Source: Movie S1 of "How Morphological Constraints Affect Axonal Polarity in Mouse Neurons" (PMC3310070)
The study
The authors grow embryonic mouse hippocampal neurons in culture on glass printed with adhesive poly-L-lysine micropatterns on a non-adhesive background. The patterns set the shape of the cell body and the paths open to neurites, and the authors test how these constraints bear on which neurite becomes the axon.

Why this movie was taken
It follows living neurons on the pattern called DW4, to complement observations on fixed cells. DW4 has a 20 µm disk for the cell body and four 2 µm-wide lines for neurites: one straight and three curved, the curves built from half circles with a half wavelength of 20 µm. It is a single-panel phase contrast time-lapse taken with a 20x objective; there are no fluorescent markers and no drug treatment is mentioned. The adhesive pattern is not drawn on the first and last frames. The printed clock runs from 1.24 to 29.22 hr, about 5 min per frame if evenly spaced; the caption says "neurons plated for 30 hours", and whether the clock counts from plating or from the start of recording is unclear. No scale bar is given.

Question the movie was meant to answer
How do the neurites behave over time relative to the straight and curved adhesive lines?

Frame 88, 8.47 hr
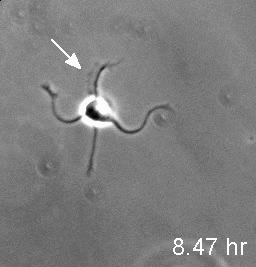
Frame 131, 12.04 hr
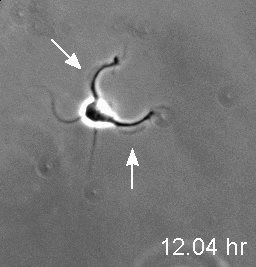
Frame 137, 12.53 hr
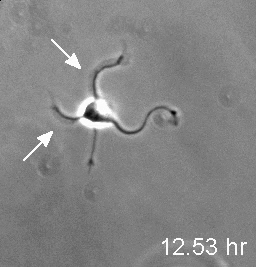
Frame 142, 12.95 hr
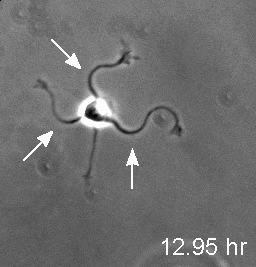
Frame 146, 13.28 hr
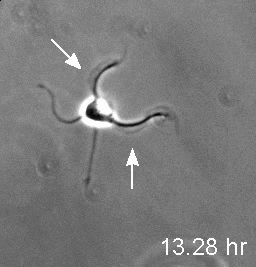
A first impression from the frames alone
Peeling occurs in all three curved neurites early, then only in the leading neurite after about 17 hr. Seen: the newest curved neurite peels repeatedly (for example frames 88, 116, 146, 154, 155, beginning again at 186), and the opposite one peels at about 12.5, 14.1 and 15.3 hr. In sampled frames from 193 onward both stay on their bends even when swellings fill them, while the thick-shafted one keeps detaching. The notes record this piecemeal but do not name the switch. Inference: shaft tension or contractility may become concentrated in one neurite before any stable axon length appears, so mechanical behaviour could be an early sign of symmetry breaking. Better adhesion of the minor neurites, or simply their thinness, are alternatives.

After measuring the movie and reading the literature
Curved-neurite peeling narrows to one neurite
In the one neuron filmed, two of its three wavy-track neurites peeled off their first bend 13 times in all and then not once in the last 149 frames, while the longest, thickest one kept peeling; why the other two stopped is untested.

This is one movie of one cell, with no axon marker and no measure of tension or adhesion. So the pattern can be confirmed but not its cause or generality.

On the DW4 pattern three neurites grow along wavy tracks. One under tension can pull off a bend and cut the corner. The first reader, from sampled frames, saw all three do this early and only the leading one late. I scored all 338 frames by profiles across the bends.

The observation holds at the first bend. The top neurite peels nine times (frames 55-187) and the left four times (108-173). In the next 149 frames neither peels, at any threshold from 2.5 to 4 px. The right neurite continues: new peels at its second and third bends, and a lasting displacement from frames 227 to 242 onward. Limits: the top neurite's outer bend still shifts by under 2 um at 209-211, 287-292 and 303-304, and the right neurite already had far longer peels at 63-102, so the bias predates the switch.

Thinning cannot explain the top neurite at 190-245, which is as dark as while it peeled; it may matter for the left neurite and later. The soma shifts toward the right neurite only from about frame 226, too late to be the trigger. Swellings still travel into the two quiet neurites after 190, 0 of 9 with a peel. But early swellings meet peels little more often than random frames do (8 of 13 against 47% for the top neurite), so I do not count this as independent support.

I lean, at about 50%, to polarisation toward the right neurite with strong pull kept there. Better anchoring of the other two (about 30%) is a serious rival.

The source paper already describes these unhookings, explains them by tension, and reports 27.7% of axons against 4.1% of non-axonal neurites unhooked at 3 days. It proposes that one neurite develops higher force at the end of stage 2. The movie's own arrows on the top and left neurites end at 189 and 176. Figs 4, 5, 6 and S6 show no time course per neurite. What remains new is the order in time in one cell. Work on Rho and myosin places contractile restraint in the losing neurites, which speaks against the first reader's idea that contractility concentrates in the winner, though contractility and shaft tension differ.

Next: score peels per neurite in many live DW4 cells, then label the axon.

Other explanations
1. T and L became better anchored: about 30%. For: in the T peels at 114-156 its dark shaft withdraws from 73 px or more to 46-60 px; later it lies along the whole traced line for long stretches, giving more contact beyond the bend. Against: the dark shaft again ends near the outer bend at 199, 210 and 288 without a first-bend peel. Adhesion not measured.
2. Thinness: about 10%. Likely contributes after 245 (T 63 to 30) and possibly for L from 190. Against for T at 190-245. L is dark again at about 205-215 with no peel. One fixed speck also loses 16% contrast late, another does not, so some dimming may be optical.
3. Chance timing in a single cell: about 5%; L alone (4 events) is weak.
4. Soma shift unloading T and L: about 5%; no detectable edge movement until about frame 226, after the switch.
5. Artefact (drift, arrows, repeats): rejected.
Alternation between neurites: T and R are not exclusive (12 frames overlap, 13.5 expected, p=0.43). L never peels while R is peeled (0 v 4.8, p=0.03), but that is 4 events and one of three comparisons.

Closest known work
Nearest: PMC3310070 (source, opened). Same: unhooking, tension explanation, axon over non-axon bias at 3 DIV in many fixed cells. Left as new: only the order in time within one living cell.
PMC13538037 (opened, passages): actin waves from the soma trigger myosin-II retraction of all neurites before polarisation; the nascent axon then escapes and actomyosin restrains the rest. Same: shared early pull-backs. Differs: no curved tracks or peeling, cortical neurons, and it places contractile restraint in the losers, against the first reader's 'contractility concentrated in the winner'.
PMC5484694 (opened, passages): stimulating the axon raises RhoA in soma and minor neurites and retracts them. Also predicts more, not less, pull in minor neurites; no peeling.
PMC5741660 (opened, passages): myosin-II-dependent tip pull-back toward actin waves. PMC5372798 (opened, passages): waves on micropatterned lines, tip retraction then growth. PMC4805541 (opened, passages): waves and neurite competition. None reports unhooking in the passages read.
PMC5478281 (abstract only): tension against adhesion in axon zippering.

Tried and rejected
Drift, repeats, arrow contamination. Hidden minor-neurite peel after 190: none in all-frame profiles or dense views. Thinness as the cause for T at 190-245. T/R alternation. Soma movement as trigger. Swellings as the trigger of peels: not supported against random frames, so my earlier use of that test as positive evidence is withdrawn. Automated tip position in T peels before frame 100 drops out and was not used.

